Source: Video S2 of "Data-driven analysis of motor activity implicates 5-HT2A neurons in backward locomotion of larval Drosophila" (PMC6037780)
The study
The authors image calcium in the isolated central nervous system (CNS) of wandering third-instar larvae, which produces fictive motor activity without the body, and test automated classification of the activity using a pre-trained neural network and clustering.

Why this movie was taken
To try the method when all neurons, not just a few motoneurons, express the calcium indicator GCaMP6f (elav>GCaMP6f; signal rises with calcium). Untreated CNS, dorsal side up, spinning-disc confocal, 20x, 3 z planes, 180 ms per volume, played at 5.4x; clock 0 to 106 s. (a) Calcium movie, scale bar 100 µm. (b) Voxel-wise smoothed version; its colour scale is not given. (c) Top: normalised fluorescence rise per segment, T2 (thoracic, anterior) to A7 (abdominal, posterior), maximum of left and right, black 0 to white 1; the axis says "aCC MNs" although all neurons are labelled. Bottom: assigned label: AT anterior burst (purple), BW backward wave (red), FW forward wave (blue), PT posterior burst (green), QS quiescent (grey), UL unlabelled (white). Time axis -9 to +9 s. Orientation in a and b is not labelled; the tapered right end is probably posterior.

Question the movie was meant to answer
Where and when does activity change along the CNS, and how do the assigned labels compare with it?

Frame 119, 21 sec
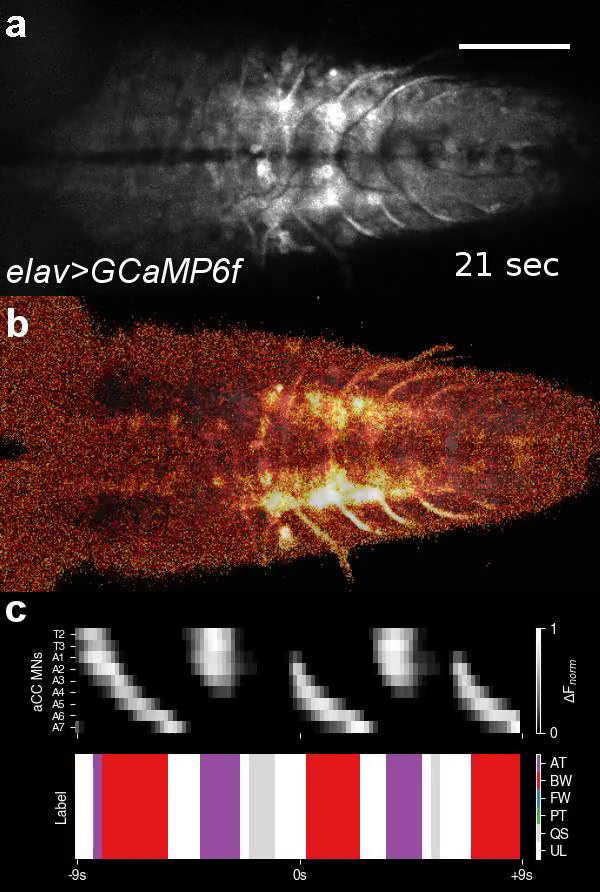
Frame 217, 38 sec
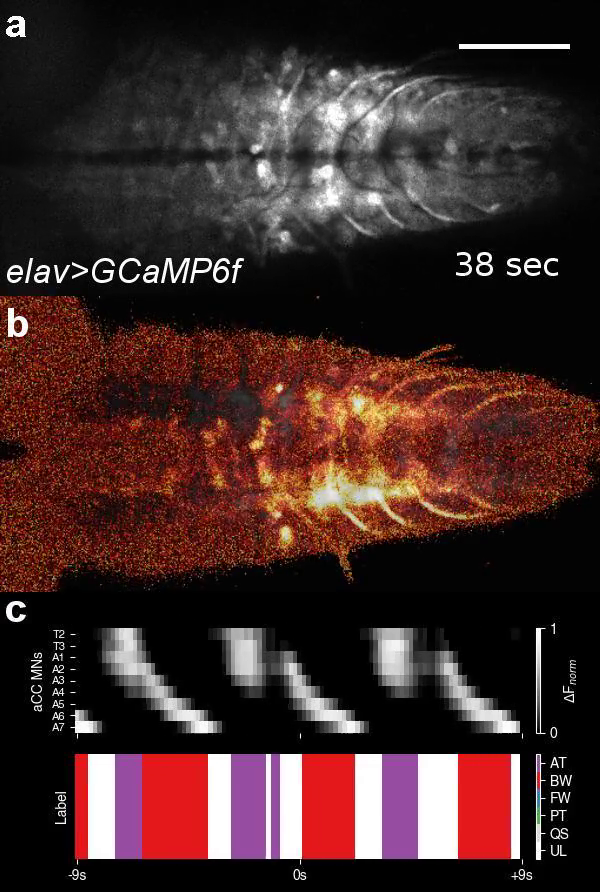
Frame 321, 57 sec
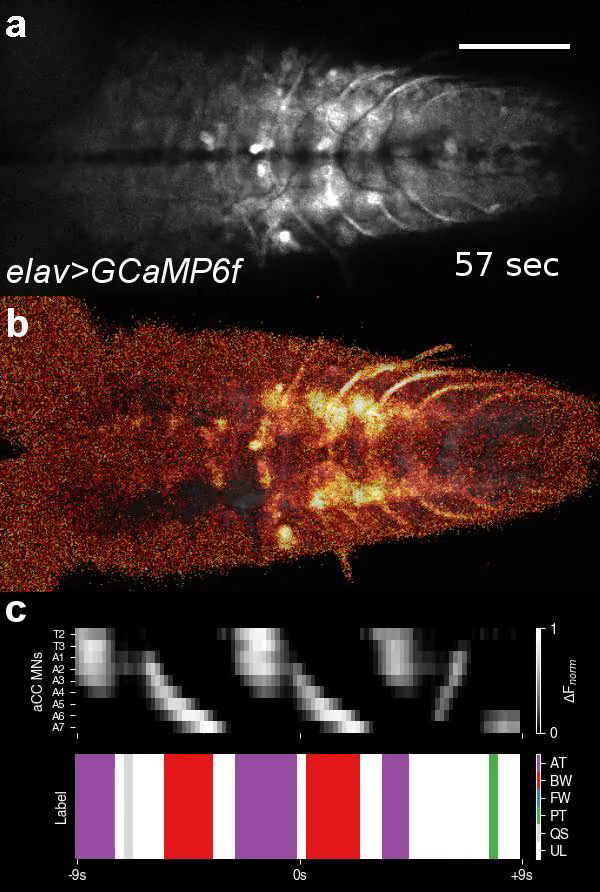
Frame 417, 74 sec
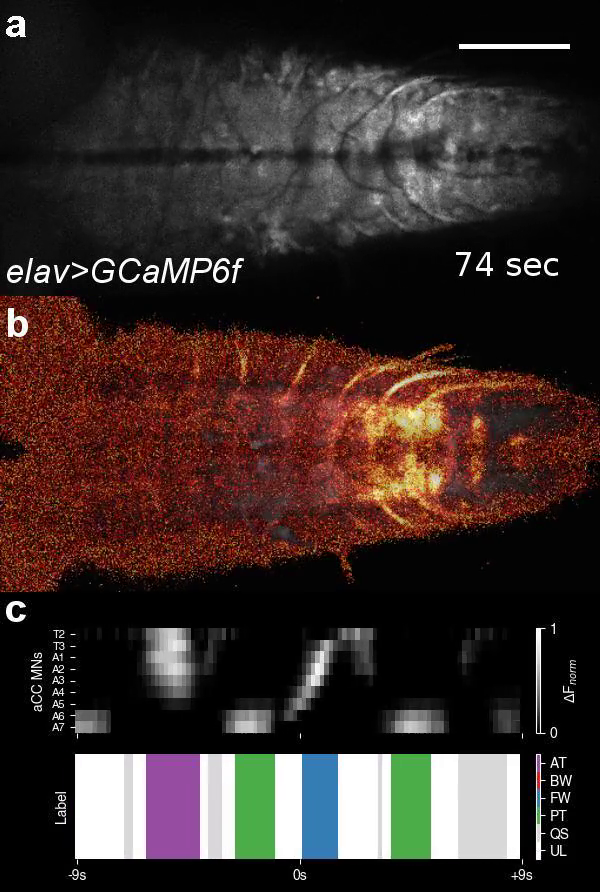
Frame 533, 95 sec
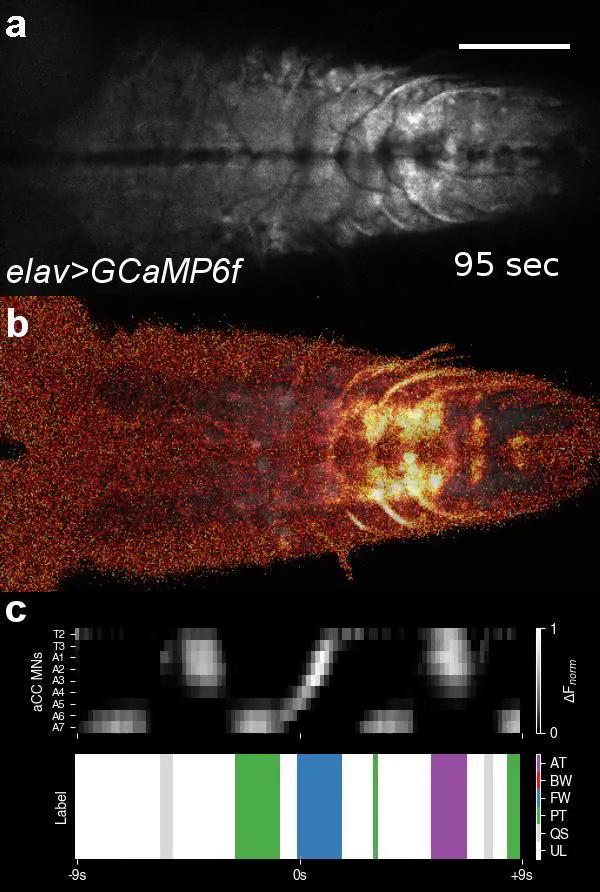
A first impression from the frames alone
One-sided nerve glow precedes and predicts the side of the coming anterior burst. Seen: at frame 136 (clock 24), nerves on one side glow, with weak thoracic neuropil, before that side bursts near clock 25. At frame 306 (clock 54), nerves on the opposite side glow while the neuropil beside them is still weak, before that side bursts near clock 56. At frame 561 (clock 100), nerves on this same second side glow before its burst at clock 101. In the first two cases the posterior tip is still active. The notes report short nerve leads for waves, but not that the nerves announce the burst side up to roughly a second ahead. Inference: the side may be chosen before the local neuropil is strongly active, with some motor, neurosecretory or modulatory axons recruited first. Alternatively, thin nerves on a dark surround may simply reveal small rises earlier.

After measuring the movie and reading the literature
Motor nerves light slightly before nearby nerve tissue
In 14 of 14 measurable one-sided bursts of one isolated fly-larva nerve cord, the outgoing nerves on the bursting side lit up about a fifth of a second before the tissue beside them; about half of that gap is also expected from ordinary waves, and the nerves did not reliably forecast the side any earlier.

When the isolated larval nerve cord produces a one-sided anterior burst, do the outgoing nerves announce its side? The first reader thought so from frames 136, 306 and 561.

Two tests the claim needs went against it or could not be run. Side information ahead of the burst is weak: two or more frames before neuropil asymmetry, nerve asymmetry has the right sign in 8 to 11 of 14 events; one frame before, in 13 of 14, when the neuropil is already right in 12. At frames 170 to 173 the upper nerves glow first and the main burst then comes on the lower side. Identifying the axons, needed for any claim about recruitment, is impossible in a movie labelling all neurons.

What is seen is an order. In this one preparation the nerve rises before the same-side neuropil in 14 of 14 measurable events, by 1.2 to 1.6 frames, 0.2 to 0.3 s. Asymmetry leads by 0.17 s at matched noise, in 14 of 15. It is not about a second. At frame 136 the neuropil was already clearly rising; dividing by the previous 16 frames makes it look quiet.

Why nerves come first is inferred. In Video S1 only aCC and RP2 motoneurons glow, and their nerve still precedes their dendritic band in 12 of 13 measurements from three anterior bursts and 9 of 10 from two backward waves, though in only 2 of 5 from a forward wave. Video S3 shows a lag in 5 of 5 nerves. So a lead can arise without any other cell class, most simply because axons show the burst with less delay than a mixed neuropil.

That is not the whole account. A lag and smoothing fitted to S2 waves alone predicts only half to two thirds of the burst lead; about 0.6 to 0.7 frame, 0.1 s, remains in 52 of 56 measurements. Smoothing fits no better than plain delay, and the short lead on the fall is unlike S1. Other signals mixed into the neuropil boxes or earlier recruitment of some axons could supply the rest. I give ordinary compartment timing 0.6 as main cause and early recruitment 0.15.

The paper reports asymmetric bursts and colours the nerves as burst-correlated in Fig 3 and Fig S2, without timing them. The nearest paper, PMC4637366, shows that nerve-root calcium follows motor spikes. What is left as new is a small timing difference of a known kind.

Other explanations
A. Display effect, about 0.8 as a contributor to the visual impression: the paper divides by the previous 16 frames, so tissue just left by a wave looks dark. FOR: neuropil already 23-40 SD up at frame 136 at ratio 1.00-1.17. AGAINST as sole cause: the raw lead survives noise matching in 14/15 events. That panel b uses this baseline is inferred.
B. Plane timing, about 0.3 as contributor: three planes per 180 ms allow up to about 0.67 frame. FOR: wave leads are that small. AGAINST: a fixed offset cannot make bursts differ from waves. Untestable in the merged movie.
C. Some motor or modulatory axons truly recruited before the local neuropil in bursts: about 0.15. FOR: the residual of 0.6-0.7 frame beyond waves in 52/56; 0-1% of same-side anterior neuropil pixels rise as early as the median nerve pixel in aligned averages. AGAINST: little side information earlier than one frame; frames 170-173; in S1, AT and BW leads are alike (-0.7 v -0.6 frame); front thoracic neuropil is not clearly later than the nerves (Up0/Lp0 -1.05/-0.56 v nerves about -0.6 to -1.9).
D. Sources mismatched or mixed differently in bursts and waves (slow interneuron or neighbouring-segment signal in the neuropil boxes): about 0.4 as contributor to the residual. FOR: lead varies with segment, largest at Ln3 (-2.7 observed, -1.0 predicted). Not tested directly.

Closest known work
Nearest: PMC4637366 (passages opened): isolated larval CNS, left-right asymmetric bursts, calcium at the nerve-root base follows spikes, peak 0.52 s late, attributed to indicator kinetics. Left as new: the axon-versus-neuropil onset difference within bursts, about 0.2 s, and its excess over waves.
PMC4918770 (passages opened): dorsal peaks precede ventral ones during waves. Same: timing differs between cord regions. Differs: waves, no nerve timing.
PMC9018013 (passages opened): pan-neuronal imaging with nerve-root recording, fictive headsweeps by left-right subtraction; no nerve lead in the passages read.
PMC6664352 (one passage): general indicator kinetics; the search words on compartment surface-to-volume matched nothing useful.
Found in search, not opened: PMC6994239, PMC4980426, PMC12088524.

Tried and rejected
Low-pass fit as evidence for slow kinetics: dropped, since plain delay fits as well. Wave-only model as a full explanation: rejected, it predicts 50-63% of the lead. Bare 5-SD thresholds: unequal noise, replaced. U alignment in a check caught preceding waves for two events (418, 471); a check omits them. S8: no visible nerves. Several S1 whole-trace lags (up to 3.4 frames) are inflated by slow dendritic decay. One S1 AT measurement (+9.4) is a wide-window crossing but is kept in the count as against. S3 label runs were extracted but events were not timed singly at 420 ms per frame.

